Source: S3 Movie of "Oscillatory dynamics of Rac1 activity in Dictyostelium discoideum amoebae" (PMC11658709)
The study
The authors film living, unstimulated vegetative amoebae of Dictyostelium discoideum by confocal microscopy to follow where the small GTPase Rac1 is active, and compare what they see with a mathematical model. Rac1 is a regulator of the actin cytoskeleton.

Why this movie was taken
It is one of a set of example recordings of single cells carrying only the active-Rac1 probe. AX2 cells stably express DPAKa(GBD)-DYFP, a yellow fluorescent probe that binds specifically to the active, GTP-bound form of Rac1; here it is shown in grey, and brighter means more probe signal. There is one panel and one channel. Each frame is a confocal section about 1 µm thick through a cell typically 5-10 µm thick. No drug or stimulus is described for these cells. The clock printed in the frames runs from 0.00 s to 314.76 s over 184 frames, about 1.7 s apart if evenly spaced. The first and last frames have no scale bar, and the pixel size is not stated.

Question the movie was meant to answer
Where in the cell is active Rac1 found, and does its distribution change over time, and if so how?

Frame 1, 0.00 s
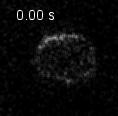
A vegetative Dictyostelium amoeba carries its own polarity machinery and needs no chemoattractant to use it. Rac1 switches between a GDP-bound form, mostly held in the cytosol by GDI, and a GTP-bound form on the plasma membrane; GEFs turn it on and GAPs turn it off. In other work, active Rac1 drives Arp2/3-based actin assembly through SCAR/WAVE at protrusions, and also works through formins and, at the rear and flanks, through IQGAP-cortexillin complexes. The DPAKa(GBD)-DYFP probe binds only Rac1-GTP, so its enrichment at the membrane reports where the switch is on, while unbound probe stays in the cytosol. The recording asks whether an unstimulated cell can arrange this activity into domains, and whether they stay, move or vanish.

At the start the cell is already asymmetric: active Rac1 is concentrated in one broad, patchy cortical arc spanning roughly a quarter to a third of the rounded outline. The opposite cortex and the flanks carry only weak, broken signal, and the interior is dim, as expected if little bound probe lies away from the membrane. The arc is probably a prospective or current leading edge, but one frame shows neither movement nor actin. Small spots elsewhere are close to noise.

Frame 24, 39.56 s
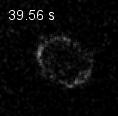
The cell dismantles its single Rac1 domain and ends with two, at roughly opposite ends. Active Rac1 first intensifies within the original arc (about 7-14 s). By 21-26 s the arc has become a thick, shorter bulge standing out from the cell outline, which supports the earlier guess that it marked a site of protrusion. The bulge then breaks up within seconds, and its margin is smooth again by 39.56 s.

As it fades, active Rac1 persists on the adjoining flank, and a new patch forms at the far pole by about 33 s and broadens there. The flank signal probably spread along the cortex from the old arc. The distant patch looks more like local activation than travel, since no bright band crosses the intervening cortex.

Autocatalytic GEF recruitment, delayed GAP inhibition and competition for a shared Rac1-GDP pool could produce this switching. A ruffle leaving the thin section could exaggerate the bulge's loss.

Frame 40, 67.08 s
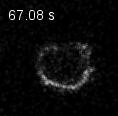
The cell resolves its two competing Rac1 domains into one dominant domain on the far side. Until about 53 s they coexist, and the flank domain swells into a small bulge. At the same time the far-pole domain spreads along the cortex toward it, so by 58 s active Rac1 forms a beaded, nearly continuous band joining the two. The flank end then dims within about 4-9 s, leaving a strong, continuous arc over roughly a third of the outline at 67.08 s.

This gradual filling-in fits autocatalytic activation spreading into neighbouring membrane, while loss at the flank could reflect GAP-mediated inactivation or competition for Rac1-GDP; the probe cannot separate these. The cortex opposite the arc flattens and draws inward from 53 s, probably by contraction, though a shift in the section could contribute. The arc's own margin hardly advances, so high Rac1 activity does not yet mean net protrusion here. A weaker patch also appears at one corner of the flattened side from 58 s, so dominance is incomplete.

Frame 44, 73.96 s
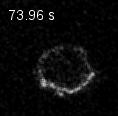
The cell now holds a single dominant Rac1 domain, and that side of the cell begins to advance slightly. Active Rac1 keeps to the same broad arc throughout these 7 s, and the middle of the arc moves outward by less than a tenth of the cell's width. The shoulders of the opposite side draw in a little. The weaker corner patch dims within about 2 s and does not recover, so dominance is more complete than at 67.08 s. Persistence with small, coordinated shape changes suggests early polarisation, probably Arp2/3-driven actin growth under the arc with contraction opposite, though neither actin nor myosin is labelled.

Activity inside the arc is still uneven, gathering at the old flank end and along the far side. From 68.80 s a small projection carrying active Rac1 stands just outside the arc and stays in place to 73.96 s, so it is probably a real ruffle or short protrusion rather than noise. A slight drift of the whole cell could account for part of the advance.

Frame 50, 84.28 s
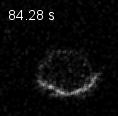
The cell consolidates its polarity: one Rac1 domain stays on the advancing side, while the shoulder beside it loses about half of its remaining signal. The arc becomes more even, with the gaps and bright clumps of 73.96 s largely smoothed out. The flank on the other side loses about a quarter of its signal, but the opposite pole, already dim, falls by only about a tenth. Competition for Rac1-GDP or stronger GAP activity beside the front could explain this uneven loss; bleaching or a focus shift fits it less well, because the arc itself does not dim.

The opposite margin retracts by nearly a tenth of the cell's length, slightly more than the middle of the arc advances, so the cell mostly shifts as a whole and shortens a little. The arc's ends jut outward as corners, one carrying a faint, flickering extension, suggesting the front is broadening sideways. The small projection fades by about 79 s as the neighbouring margin moves out to its position, so it was probably a short ruffle absorbed into the front.

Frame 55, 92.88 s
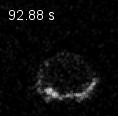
The cell keeps one Rac1 domain facing the same way and moves steadily toward it, while the front changes from a smooth arc into a ruffled, flatter edge. Active Rac1 stays fairly even until about 88 s, then breaks into clumps. By 92.88 s the strongest is a thick patch near one end of the arc, while the middle is thinner. From about 89 s, weaker Rac1-positive folds lie just outside the main line near both ends, probably small ruffles or short protrusions. Rims of forming macropinocytic cups are possible, since AX2 cells make them, but no closure is visible.

The arc's margin and the opposite margin both move the same way in this interval. Since 67 s the cell's centre has travelled about a fifth of its diameter toward the arc, so the small steps add up to net movement, consistent with actin-driven spreading at the front and tension or contraction behind. Drift of the whole field cannot be excluded without a fixed landmark. Local positive feedback could build the clumps while the polarity persists.

The opposite cortex shows brief beads at 86-89 s but stays weak, and loses about a further fifth by 92.88 s.

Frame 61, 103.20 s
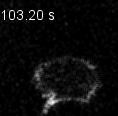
The cell's broad Rac1 front splits toward its two ends, and one end becomes a narrow protrusion. The small fold outside the arc at 92.88 s joins the neighbouring strong patch by about 96 s. It then extends to roughly a quarter of the cell's width, carrying active Rac1 along its length, so at least this fold was a real protrusion. Local Arp2/3- or formin-driven actin growth is probable, but actin is unlabelled.

Meanwhile the middle of the arc thins from about 96 s, nearly breaks at 101.48 s and is a weak, slightly concave line at 103.20 s. The far end keeps a dimmer patch. Delayed GAP inhibition could extinguish the centre. An open cup between the corners is possible, but its weakly marked base argues against a typical macropinocytic cup.

From about 98 s active Rac1 returns to the flank beside the protrusion and to the opposite shoulder, so the single-domain polarity is loosening. Rac1-GDP freed from the fading centre could feed these sites.

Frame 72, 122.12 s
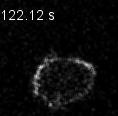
The cell abandons its old Rac1 front and shifts activity to the opposite side, reversing the biochemical polarity. The narrow protrusion shortens to a blunt corner by about 113 s and a small bump by 122.12 s, while the far corner of the old front rounds off. Active Rac1 on the flank and opposite shoulder is beaded at 106 s, then strengthens into two arcs with a weaker stretch between them, leaving the old front faint and broken. Inactivation there probably frees Rac1-GDP for reactivation elsewhere, but that margin has barely advanced, so reversed migration is not shown.

At the protrusion's base, Rac1-positive membrane folds inward by 106 s, forms a small ring with a dim centre at 113.52 s, then fades over about 5-9 s. This could be a small macropinosome losing active Rac1 after closure, although a folded protrusion cut in cross-section would look similar. The wide concavity between the old corners fills out rather than closing, further evidence against a large cup.

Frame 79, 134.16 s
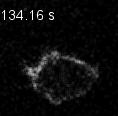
The cell joins its two new Rac1 arcs into one broad domain opposite the old front, and this side now begins to protrude locally. The weak stretch between the arcs fills in by about 125 s, and by 131 s active Rac1 runs almost continuously from the flank over to the far shoulder. The junction, where a faint projection already stood at 122.12 s, pushes out into a blunt corner by less than a tenth of the cell's width. A Rac1-rich projection appears on the flank between 127 and 131 s, stays attached and broadens by 134.16 s.

Protrusion thus follows the shift in Rac1 activity by some 20 s, consistent with Rac1-GTP recruiting actin-assembly machinery, though a ruffle entering the section could mimic such sudden appearance. The margin between corner and projection turns slightly concave, so an early cup is possible.

The lower flank dims, while the old front remains faint and patchy with its small bump. The shoulder flattens. The cell's centre has moved toward the new domain by only about 5% of its diameter, so reversed migration is at most beginning.

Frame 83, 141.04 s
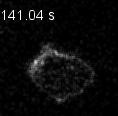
The cell narrows its new Rac1 front toward the flank and appears to build, then cover, a small cup there. Between the blunt corner and the flank projection, the strongly Rac1-positive margin bends inward and is most sharply concave at 139.32 s. Within one further frame the outline is convex. A bright Rac1 spot now lies across the former opening, while a second spot remains just inside, close to where the concavity's base stood.

This strengthens the earlier suggestion of a cup, whose rim may be converging, probably driven by Arp2/3 actin. However, a ruffle folding into the section, or simple outward growth of the concave margin, could look the same. No sealed vesicle is resolved.

The corner meanwhile extends a short, diffuse Rac1-positive projection. The far shoulder holds its signal until about 136 s, then dims unevenly, perhaps because GAPs act there or the flank outcompetes it for Rac1-GDP. The adjoining far end draws in slightly, and the old front's small bump persists.

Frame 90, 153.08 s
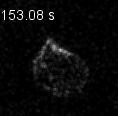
The cell moves its strongest Rac1 activity from the flank to the near shoulder, with the corner between them growing into a pointed protrusion, and net movement now reverses too. The flank is brightest until about 144 s, then fades. From 147.92 s the shoulder beside the corner carries a continuous line that is strongest by 151-153 s. The corner sharpens and extends by roughly a tenth of the cell's width, keeping active Rac1 along both sides, probably with actin growth beneath.

The flank, far end and old front draw inward, and the old front's bump is gone by about 150 s. The cell narrows. Since 122 s its centre has moved by nearly a fifth of its diameter toward the Rac1-active side, with front and rear margins shifting together. Drift is possible, but the direction turned only after Rac1 had switched sides, which favours active movement.

Beneath the flank, paired Rac1 spots give way to a small, dim-centred loop by 147.92 s, then a weak internal patch by 153.08 s. This fits a closing macropinocytic cup losing active Rac1, but an infolded ruffle remains possible. The flank's fading could free Rac1-GDP for the shoulder.

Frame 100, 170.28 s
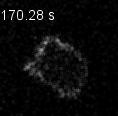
The cell loses its focus on one front and spreads Rac1 activity over several sites, giving it an angular, multi-cornered outline. Activity first stays strongest along the corner and near shoulder while the flank fades. By about 162 s a continuous Rac1 line is back on the flank, and a thin, faint projection has emerged from it in under 3.5 s. Its tip lies well beyond the earlier margin, which argues against a retraction fibre. It then thickens and gains active Rac1 without lengthening much, perhaps as branched actin fills in around a filopodium-like extension, though a ruffle entering the section could look similar.

From about 165 s the lower flank straightens and its Rac1 line reaches the end opposite the corner, where a patch remains. The cell's centre moves a further 5% or so of its diameter toward the corner, mostly before about 165 s, then stops. The corner itself blunts as its apex dims by 170.28 s. Reversed movement therefore continues while Rac1 is concentrated there and stalls as activity spreads. Several locally self-activating sites may be competing without a winner, while the far side stays weak.

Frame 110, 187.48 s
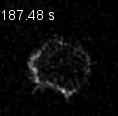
The cell resolves its competing Rac1 sites in favour of the flank and lower side, and by about 178 s the balance of activity has swung back across the cell from the old corner. The flank projection broadens and blunts by about 175 s, and by 182 s a strong, continuous Rac1 line has replaced it. The recesses beside it fill out by roughly a tenth of the cell's width, so its base widened into a front instead of the tip growing on. Branched actin spreading sideways is probable, though tip retraction also contributes.

From the end opposite the corner, a thin Rac1-positive projection emerges by 173.72 s, extends to about a fifth of the cell's width, then shrinks to a short spike. The lower flank strengthens and links this end to the new front, making one domain of about 40% of the outline by 187.48 s. A fine, faint extension stands where the two meet, and the shallow concavity between the ends shows no sign of closing.

The old corner and near shoulder fade steadily from about 170 s and have lost about half their signal by 186 s, while the flank's rises by more than half. Loss and gain run side by side, which fits a shared Rac1-GDP pool, but the order does not show which drives the other. The far side rounds out slightly with weak signal, and net migration is not evident.

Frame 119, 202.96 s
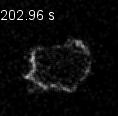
The cell keeps its flank front but opens a second Rac1 domain across from it, so the flank's apparent win at 187.48 s did not last. By about 193 s, active Rac1 rises on the far side's shoulder beyond the old corner. It strengthens there until about 198 s, and by 202.96 s the shoulder bulges slightly and a weaker line continues down the far side. The flank does not clearly dim, so simple competition for Rac1-GDP explains this poorly unless the pool is not yet limiting. Local GEF activation is more likely.

On the flank side, the fine extension is lost and the concavity fills out by about 196 s, ruling out a closing cup there. A new Rac1-positive spike grows from the front between 193 and 198 s, then becomes a broader-based point, probably as branched actin widens it. The spike at the end opposite the old corner retracts.

The weakly active margin between the two fronts flattens and draws inward, perhaps under cortical tension, making the cell boxier without clear net migration.

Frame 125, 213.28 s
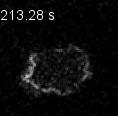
The cell keeps its flank front, but the second Rac1 domain does not hold its place. It fades on the shoulder and shifts along the far side. The shoulder is still bright at 206 s, then weakens and draws inward. Meanwhile the far side's patchy signal becomes a continuous arc by about 210 s, and by 213.28 s its brightest part stands out as a small point. This order fits activation spreading into neighbouring cortex while delayed GAP activity extinguishes the earlier site, although separate local activation is possible. The point is too new to call a sustained protrusion.

On the flank, the spike blunts into a thick, Rac1-rich corner. From about 210 s the margin between it and the old corner bends inward, with a thickened, partly doubled line that suggests a ruffle or shallow cup; no closure is visible. The lower flank advances slightly as the weakly active opposite margin retracts by about a tenth of the cell's width, hinting at net movement, though drift could contribute.

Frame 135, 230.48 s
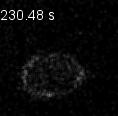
The cell fills out its flank front and then lets Rac1 activity there collapse, leaving a weaker, more rounded distribution. From about 217 s a diffuse, Rac1-positive margin advances beyond the strong line beside the thick corner. By 222-225 s, outer and inner lines run side by side, the recess between corner and old corner lying between them. The outer line is smooth by 227 s, while the inner one shrinks to a remnant near the old corner and is gone by 230.48 s.

This strengthens the earlier ruffle-or-cup reading: the lines could be a cup's lip and base, or overlapping ruffle sheets. A bleb is less likely because both lines carry active Rac1. No sealed vesicle is resolved.

The far-side point persists to about 218 s, then blunts and draws in, so it was a brief protrusion. The front's late dimming, by about half from 220 to 230 s, suggests rapid Rac1 inactivation, although a focus shift could contribute, especially as the section also shrinks. The cell's centre still moves about a tenth of its diameter toward the flank and lower side, mainly because the weaker margins draw in, so the earlier movement continues and then slows as the front fades.

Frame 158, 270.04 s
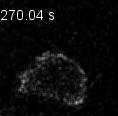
The cell passes through a quiet phase and then rebuilds Rac1 activity at several sites, so the collapse at 230.48 s was reversible. Until about 244 s its membrane signal stays dim and broken, and its section rounds up and shrinks. The later recovery rules out bleaching as the main cause, though a focus shift could contribute.

By 251 s a faint Rac1-positive protrusion extends from one pole, by about a fifth of the cell's width. By 256 s it has brightened, and a second, separate arc has appeared across the cell's top and far shoulder, which suggests independent local activation. This arc reaches the opposite end by 263 s, where a Rac1-rich corner protrudes, and the section widens again. By 270.04 s the two domains almost join around more than half the outline, leaving the remaining side weak and concave, perhaps under cortical tension.

Recovery of GEF activity, or decay of GAP-mediated inhibition, could restart local positive feedback in this way. The first pole draws in slightly, so this is respreading rather than directed migration.

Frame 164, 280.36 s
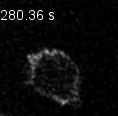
The cell withdraws its first-pole protrusion and gathers Rac1 activity on the neighbouring shoulder. The pole is still strongly Rac1-positive at 271.76 s, dims and turns diffuse by 273-275 s, then draws in by about a fifth of the cell's width. Because dimming begins before most of the withdrawal, local Rac1 inactivation probably removes support for actin assembly and lets cortical tension pull the pole back. Meanwhile, activity on the shoulder condenses from about 276 s into a thick, Rac1-rich corner by 280.36 s. Spread from the adjoining arc or Rac1-GDP freed from the pole could feed it.

The weak, concave side straightens and gains a fairly continuous Rac1 line by 278-280 s, so activity now traces almost the whole outline of a narrower, rounder cell. A stub and a faint outer line remain at the old pole, probably a collapsing ruffle, though a shallow cup is possible. The opposite corner stays active throughout, so two distant sites still coexist without clear migration.

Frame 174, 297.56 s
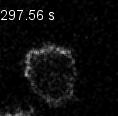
The cell resolves its two distant Rac1 sites into one broad front. The corner opposite this front is still active at first and puts out a short Rac1-positive spike at about 284 s. The spike shrinks away by 289 s, and the corner rounds off and dims, most clearly by 292-294 s. Meanwhile, activity in the thick shoulder corner spreads along the adjoining flank toward the old pole while the top arc strengthens, so by 297.56 s Rac1 marks a nearly continuous front around about 40% of the outline. Self-reinforcing activation with competition for Rac1-GDP fits this order, although local GAP activity could also silence the far end.

The flank fills out to about where the faint outer line stood at 280.36 s, so that line was not simply a collapsing ruffle. The top advances only slightly, so sustained migration is not shown.

A second cell with a Rac1-rich edge approaches the weakly active side from about 284 s, but no contact or response is visible.

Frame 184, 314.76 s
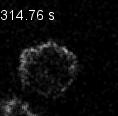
The cell holds its broad front to the end of the recording and now couples it to modest net displacement. The top margin and shoulder-side flank advance by up to about a tenth of the cell's width, while the opposite end dims unevenly and draws in by slightly more, mostly after 309 s. Active Rac1 also spreads down both sides until it marks roughly half the outline. Actin-driven growth in front and cortical contraction behind probably explain this, though drift or a focus shift could contribute.

The top margin sharpens into a Rac1-positive point by about 306-311 s, then blunts. The shoulder corner forms a dim-centred loop by 309-311 s that is unresolved by 314.76 s: a small cup or a folded ruffle.

The second cell's projection comes close at 301-303 s. The rear withdraws afterwards, but one approach cannot establish a contact response.

Across the recording, the balance of active Rac1 swings back and forth between two opposite sides of the cell without an applied stimulus. It changes sides near 36, 112 and 178 s, and again through the dim phase at about 235-245 s, so the final front faces the same way as the first.

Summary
This unstimulated amoeba repeatedly switches its main domain of active Rac1 between two opposite sides, and its body tends to follow. From other work, GEFs switch Rac1 on at the membrane, GAPs switch it off, and Rac1-GTP promotes actin assembly. The cell began with one arc (0 s), passed through two separated domains (about 33-55 s) and settled on a dominant front opposite the first (67-93 s). That front broke up (96-103 s), and activity returned to the original side (by 122 s), spread over flank, corner and shoulder (134-170 s), then swung to the flank and lower side (187 s). A second domain opened briefly across the cell (193-206 s). Signal collapsed to a dim state (230-248 s), rebuilt at separate sites (251-270 s) and ended as a broad front facing the same way as the first (298-315 s). The cell's centre moved about a third of its diameter toward the second front (58-115 s), a quarter back (119-165 s), a fifth toward the flank and lower side (198-232 s) and a similar distance toward the last front (270-315 s). Local self-activation, delayed inhibition and competition for Rac1-GDP could produce such switching; sequestration of active Rac1 by DGAP1, proposed in other work (PMC13299636), could also remove it from the front. None was measured.

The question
Active Rac1 is found mainly at the cell cortex, in one or more arcs or patches, with little signal inside. Its distribution changes by alternation: the balance of activity lies on one side at 0-30 s, on the opposite side at about 60-100 s, back at 120-165 s, over to the flank and lower side at 185-225 s, and back again after the dim phase. About nine tenths of the variation in its direction lies along one axis. Similar states recur after about 135 s. The domain swings back and forth by way of the same flank and makes no net turn, whereas a companion recording of a rotating domain makes more than three full turns. The rhythm is imperfect: the third front is more lateral, the fourth reversal passes through a nearly even, dim state, and only about two cycles were filmed. The movie answers the question for one cell in one section. The mechanism, the three-dimensional pattern and how typical this cell is remain unanswered.

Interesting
First, the membrane signal dimmed almost everywhere (230-248 s) between two fronts, then returned at separate sites. This could be a cell-wide refractory state rather than simple redistribution. I am moderately sure of the dimming, since focus may contribute, and unsure of the cause. Fast volumetric imaging with a membrane reference, then optogenetic Rac activation during the quiet phase, would test it.

Second, movement followed the Rac1 reversals but with an uneven delay: net displacement turned from a few seconds to about 30 s after the balance of activity changed sides. Overall, the cell moved fastest when Rac1 was most one-sided. A further step, such as SCAR/WAVE activation or release of cortical tension, may set the delay. I am fairly sure that movement tracks polarity and less sure of each delay, since drift of the field cannot be excluded. Imaging Rac1-GTP with an F-actin and a SCAR/WAVE marker, beside a fixed landmark, would test it.

Third, small dim-centred loops formed near folded active membrane (113, 148 and 309-311 s), and the first two then weakened. In other AX2 cells, patches of active Rac lie within macropinocytic cups (PMC5154761). The loops could be cups switching off Rac1 around closure, or ruffles in cross-section. My confidence is low. Fluorescent dextran uptake with a PIP3 reporter and volumetric imaging would distinguish them.

